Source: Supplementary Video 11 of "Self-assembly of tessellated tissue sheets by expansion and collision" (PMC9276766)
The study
The authors grow separate epithelial monolayers in silicone stencils on collagen IV-coated dishes, remove the stencils so the tissues can grow outward, and film how neighbouring tissues interact. Most of the work, and apparently this movie, uses MDCK-2 dog kidney cells; no drug treatment is mentioned for it.

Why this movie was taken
It is a close-up of a place where three tissues come together, with an inner tissue (magenta, left) lying between two outer tissues (green, top and bottom). The tissues are of the same cell type and were labelled before seeding with CellBrite membrane dyes of different colours, so colour reports tissue of origin. The dye dilutes as cells divide and spread, so it is dimmer near tissue edges. Fluorescence is overlaid on phase contrast (grey cell outlines); the black area on the right is free of cells. Single panel, 10x objective, one image every 10 min, printed clock 0 to 1070 min. Scale bar 250 µm.

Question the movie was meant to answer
How do the three tissues, their shared boundaries and their free edges behave over time where the tissues meet?

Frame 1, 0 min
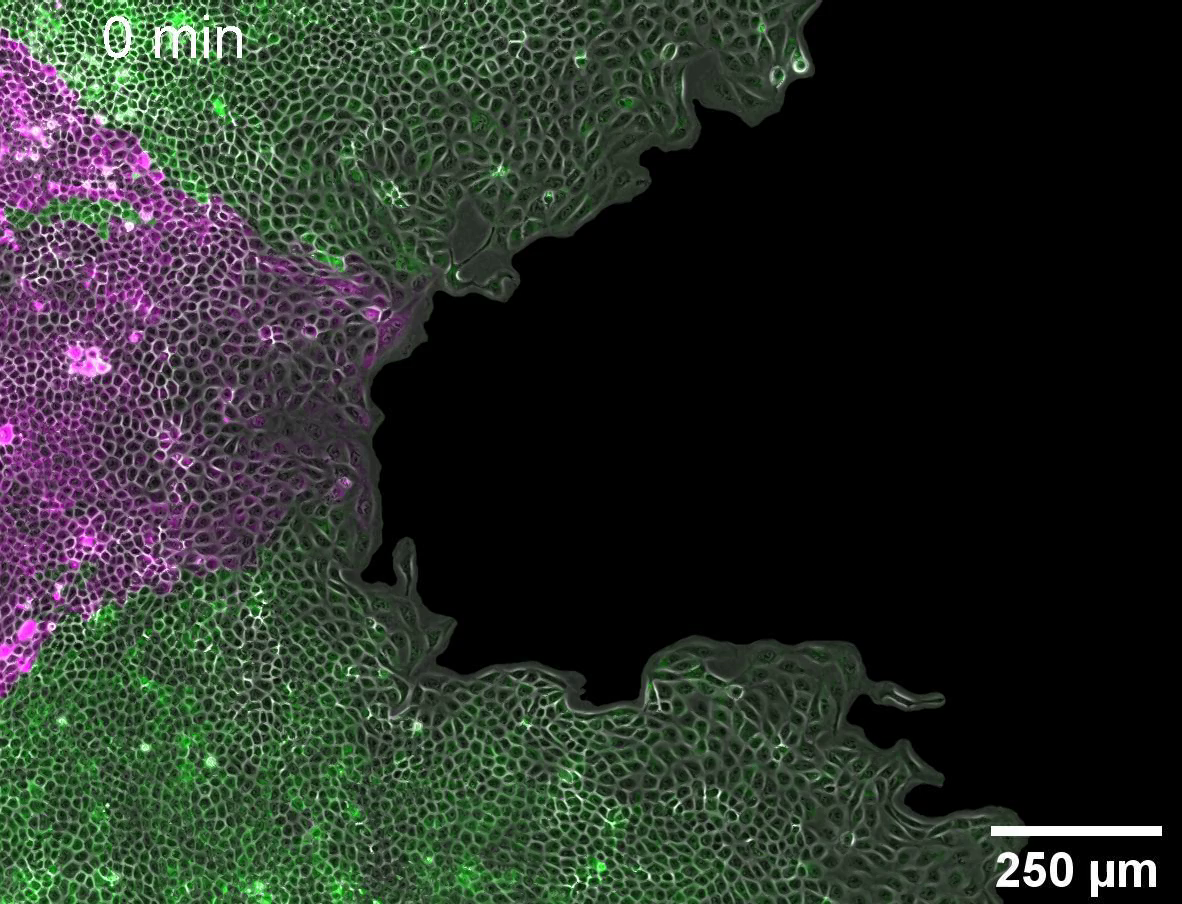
Three MDCK epithelial sheets of the same cell type have already collided, and they still share a free edge facing empty collagen IV. In such sheets, E-cadherin junctions couple neighbours mechanically. Edge cells crawl outward on Rac-driven lamellipodia while followers pull, stretch and divide behind them, and crowding slows both movement and division. Because the cells are all of one type, no difference in adhesion should sort them. The experiment therefore asks whether mechanics alone keeps the boundaries sharp, and whether the inner tissue advances with its neighbours or is squeezed and sealed off between them.

At this moment the inner tissue forms a wedge that narrows toward its free edge, at the back of a bay between the two advancing outer tissues. CellBrite labels meet along continuous seams with no visible gap, and mixing is limited to a strip of outer-labelled cells within the inner tissue near the upper seam. Deep cells are small and packed, whereas marginal cells are larger and flatter, a gradient typical of an expanding sheet. The outer tissues' margins are ragged, with finger-like protrusions that probably mark leader cells, while the inner tissue's edge is smoother. Dye dilution leaves the origin of the outermost cells, particularly near the lower junction, uncertain.

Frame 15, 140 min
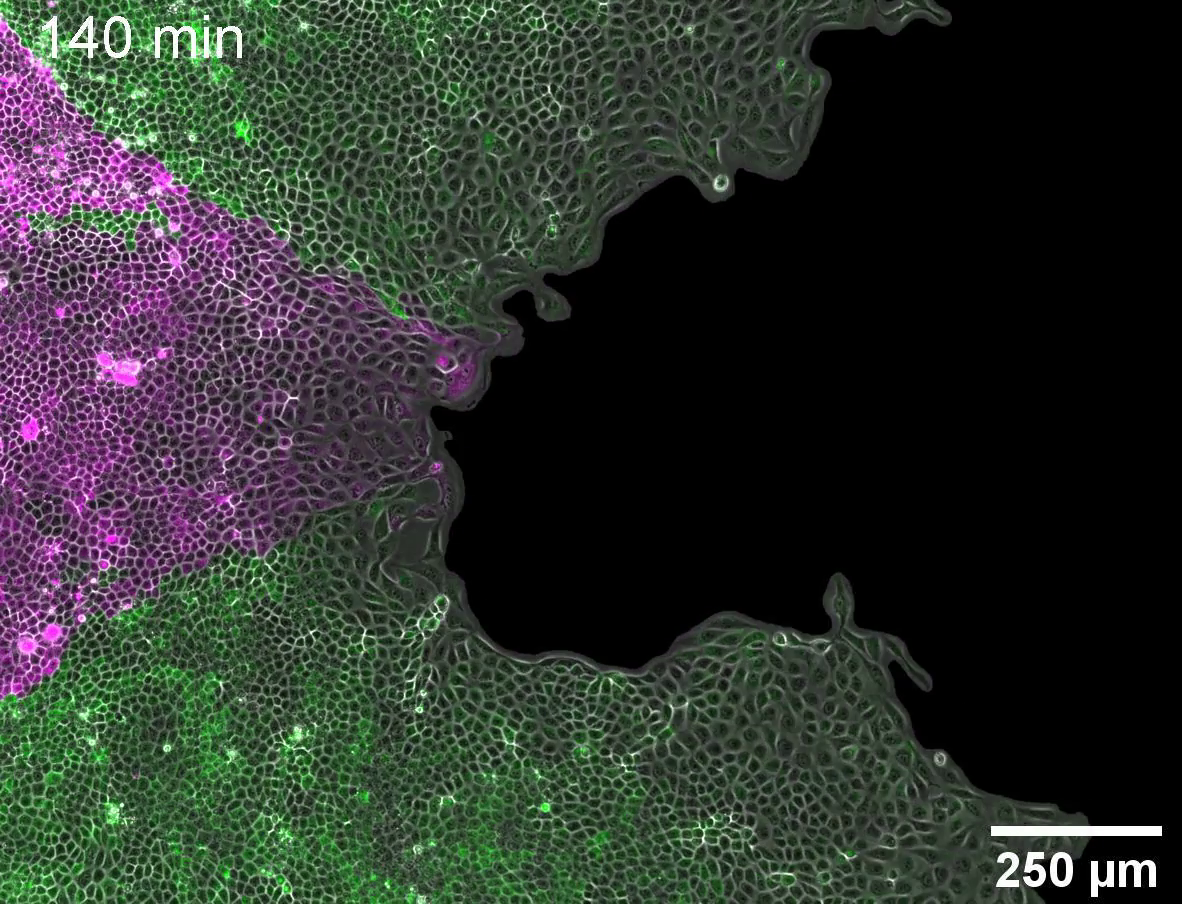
All three tissues are expanding into the free space together, with the inner tissue carried forward rather than left behind. Its margin advances roughly 100 µm, while a bright labelled clump deep in the sheet moves only about half as far. This speed gradient stretches the tissue behind its edge, as expected if marginal crawling pulls on E-cadherin-coupled followers.

Meanwhile, the outer tissues converge on the wedge, and its exposed front appears to narrow. At its upper end, a group of labelled inner cells bulges out as a rounded lobe, staying attached along the seam. Both seams lengthen forward yet remain sharp, and the misplaced outer-labelled strip stays coherent, so cells move with their neighbours rather than intermingling.

At the lower junction, a finger of the outer tissue leans across to the inner margin by 20 min and traps a pocket of bare substrate. Two smooth pockets without nuclei or puncta remain there at 140 min (the overlay shades enclosed gaps like tissue), while a faintly inner-labelled cell beside them rounds up at 70-80 min, probably to divide. The tissues therefore join here by bridging first and filling later. Farther along, the lower tissue's notch smooths into a concave arc, possibly under tension from an actomyosin cable.

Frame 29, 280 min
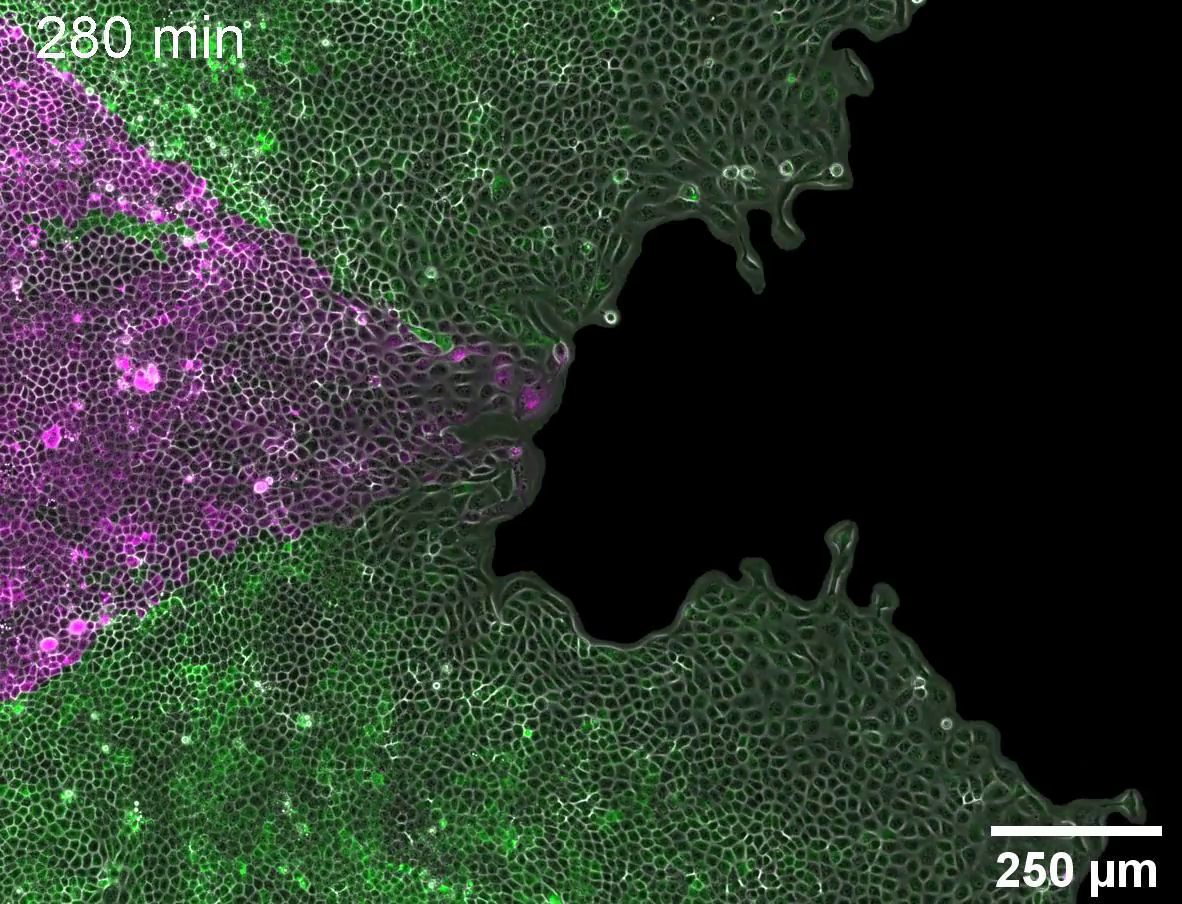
The outer tissues keep converging, narrowing the inner tissue while it is carried forward. Labelled cells on its two frontal lobes advance about 100 µm, against about 40 µm for the deep clump and an intermediate distance for bright cells on the upper seam. Meanwhile, the lobes approach each other, their lateral spacing falling from about 135 to 75 µm. Inner cells behind them elongate forward, consistent with marginal traction transmitted through E-cadherin junctions.

The cleft between the lobes stays bare rather than filling with cells: its interior is smooth, without nuclei or puncta. By 280 min the lobes' thin lamellae meet across its mouth and turn it into an enclosed pocket. A similar pocket forms beside the upper junction by 180 min, when an outer-tissue finger bridges to the margin, and has largely shrunk by 280 min; the lower-junction pockets shrink too. Crawling and an actomyosin cable can both act at MDCK gap edges (PMC4510701), and neither is resolved here. Inner-label puncta in the lower lobe support an inner origin for some of its flat cells, although outer-labelled cells lie just behind.

The seams stay sharp. Several rounded cells along the upper tissue's margin are probably dividing, as new fingers form nearby. One finger on the lower tissue persists throughout and extends about 70 µm farther into the bay.

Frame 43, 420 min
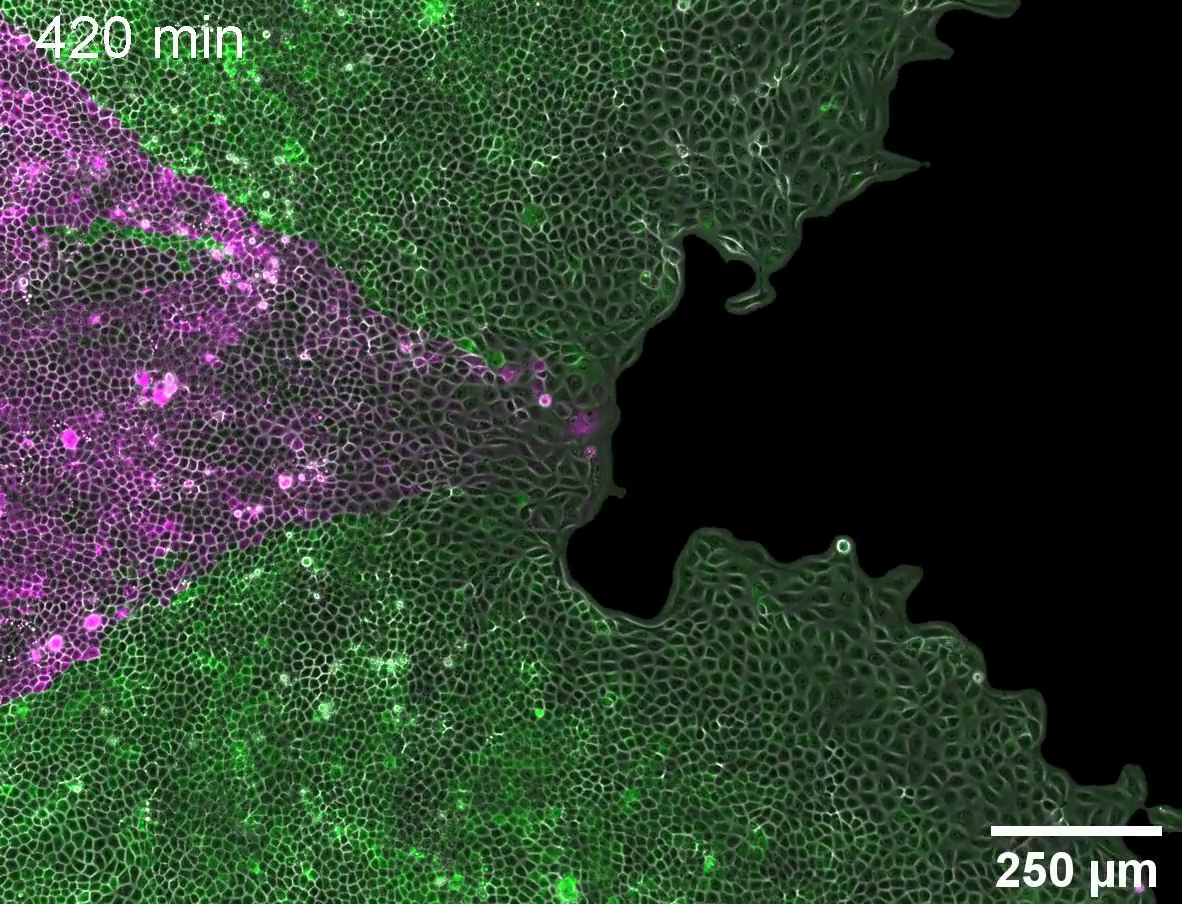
The inner tissue consolidates its split front into one continuous edge while still moving outward. The marker cells on its two lobes advance about 75 and 105 µm and come within about 45 µm of each other, against roughly 25-30 µm for the deep clump, which has slowed. The bare pocket enclosed between the lobes rounds into a smooth oval by 300 min, shrinks, and is gone by about 380 min. Neighbouring cells crawling in, perhaps helped by an actomyosin purse string, would explain this.

Just behind the front, an inner-labelled cell rounds up at 330 min and by 350-370 min lies in a bright doublet. One partner flattens back into the sheet by about 390 min while the other is still round at 420 min. This looks like a division in which one daughter fails to respread and is perhaps being extruded, although two neighbours rounding together is possible. Another inner-labelled cell at the upper edge of the front, round at 280-290 min, respreads by about 320 min, which fits a normal division.

The lower tissue's margin catches up with its long-lived finger, while the concave bay beside the lower junction narrows. Upper-tissue fingers still extend, bend and retract. Seams remain sharp deep in the sheet, and the misplaced strip stretches forward intact; dilute dye blurs them near the front.

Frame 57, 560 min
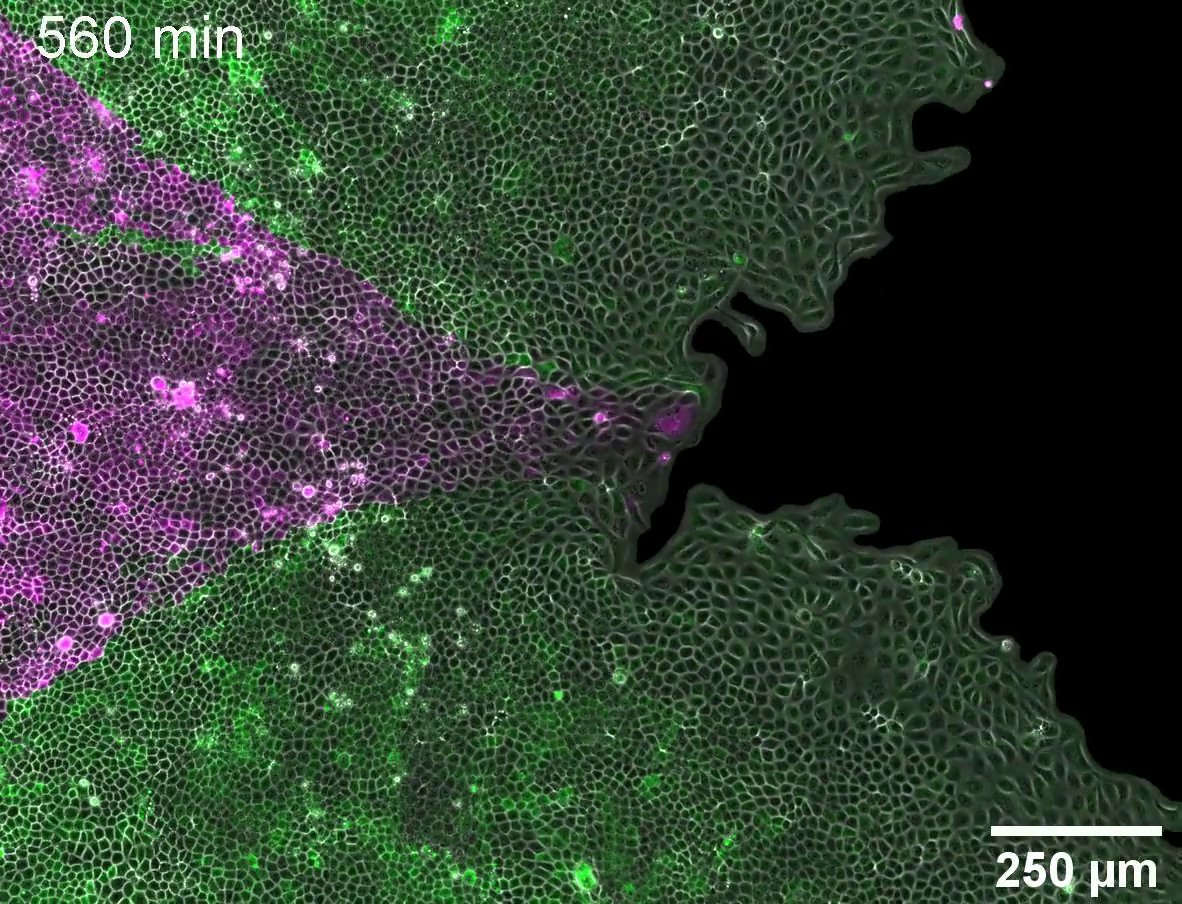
The inner tissue keeps moving outward with its neighbours and speeds up at its front. The two marker cells there travel about 130 and 110 µm, against roughly 35 µm for the deep clump, so the tissue behind the front is still being stretched. Their mutual approach, however, has stalled.

The concave bay beside the lower junction collapses into a narrow V: its arc flattens by about 470 min and is a sharp cleft by 560 min, as lower-tissue cells fill its floor and the inner front closes in. A sharp vertex suggests opposing margins crawl together and join progressively, probably through new E-cadherin contacts, rather than being drawn shut by a taut cable. Faint inner label lines one side of the cleft, so the inner tissue still has a free edge.

At the upper seam's front, outer-labelled cells become thin and elongated along the boundary, probably from shear or squeezing. The inner-labelled cell left round after its partner flattened is still round at 560 min, far longer than a normal mitosis would take, so extrusion or death is now likelier for it. Upper-tissue fingers continue to turn over.

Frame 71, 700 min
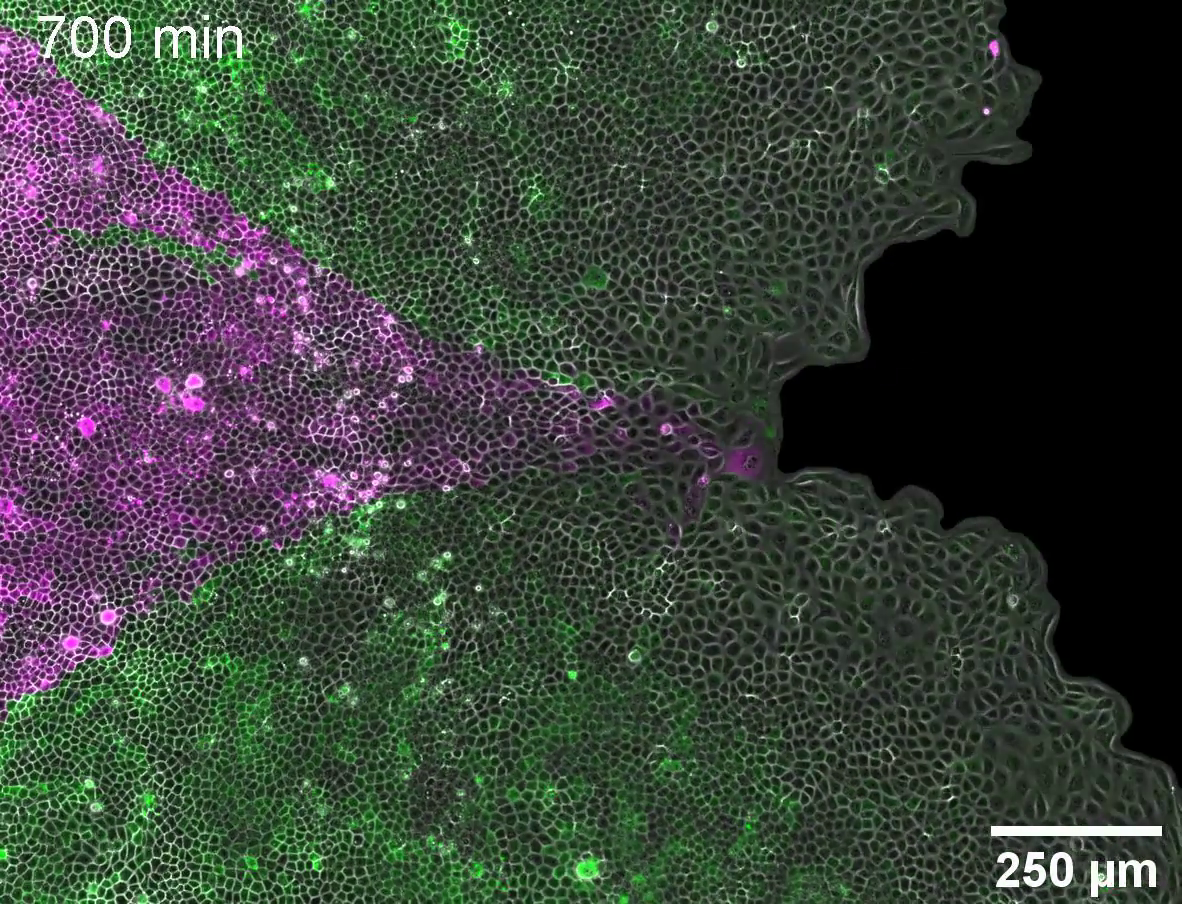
The outer tissues close in on the inner tissue's front, narrowing its exposed edge to little more than the width of one large labelled cell. The V-shaped cleft is still open at 590 min; by 600 min its opposing margins touch at the mouth first, trapping a bare pocket that shrinks away by about 650 min. The inner-labelled cells that lined it stay behind as a narrow tongue along the new seam, so they were enclosed rather than displaced. New E-cadherin contacts probably joined the margins, which would then resist being pulled apart.

The brighter frontal cell still advances about 110 µm, against roughly 65 µm for its former lower-lobe partner and 20 µm for the deep clump. The inner tip is therefore drawn out as it narrows. Faintly outer-labelled cells flank it above and stretch along the margin, while dim inner label reaches the free edge beside them.

Beside the upper junction, a curled finger bridges one notch by 610 min and the enclosed gap is nearly filled by 660 min; its cells then bridge the next notch by 680 min, and that pocket is a remnant at 700 min. Farther along, a long, thin chain of cells hangs off the upper tissue at 650 and 670-690 min. It is missing at 660 and 700 min, but the overlay seems to hide cells detached from the sheet, so its absence does not establish retraction.

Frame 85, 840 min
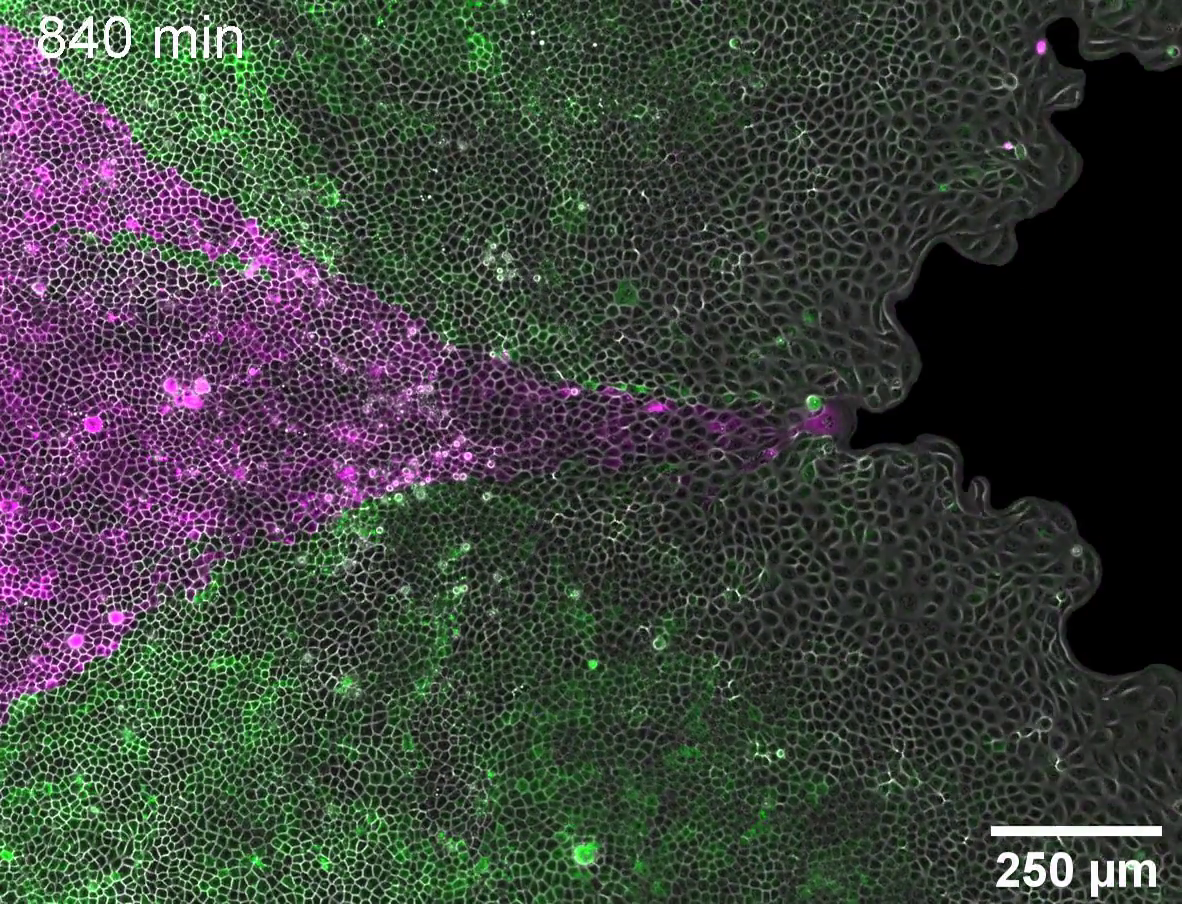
The outer tissues draw closer around the inner tissue's exit but do not seal it. One large inner-labelled cell still reaches the free edge with a thin lamella. An outer-labelled cell stretched along the margin beside it shortens by about 790 min, then rounds up against it by 820 min, either to divide or to be extruded.

This tip cell advances about 130 µm, against about 80 µm for a bright cell on the upper seam and 10 µm for the deep clump. The wedge therefore draws out into a thin stem, probably by cells stretching and rearranging under coupled traction. The tip also veers toward the upper tissue as that tissue's lobe bulges across the bay, leaving a mouth roughly 50 µm wide.

A chain of cells at the upper tissue's corner is joined to the sheet there from 710 to 750 min. By 770 min it hangs instead from the margin farther along, and only a stub remains at 780 min; it may have merged or simply detached, since detached cells seem to be hidden by the overlay. Farther on, a labelled leader cell extends on a stalk, rejoins the margin as followers catch up by about 770 min, and extends again at 820-830 min. It is absent at 840 min, probably because it lost its connection rather than because it was overtaken.

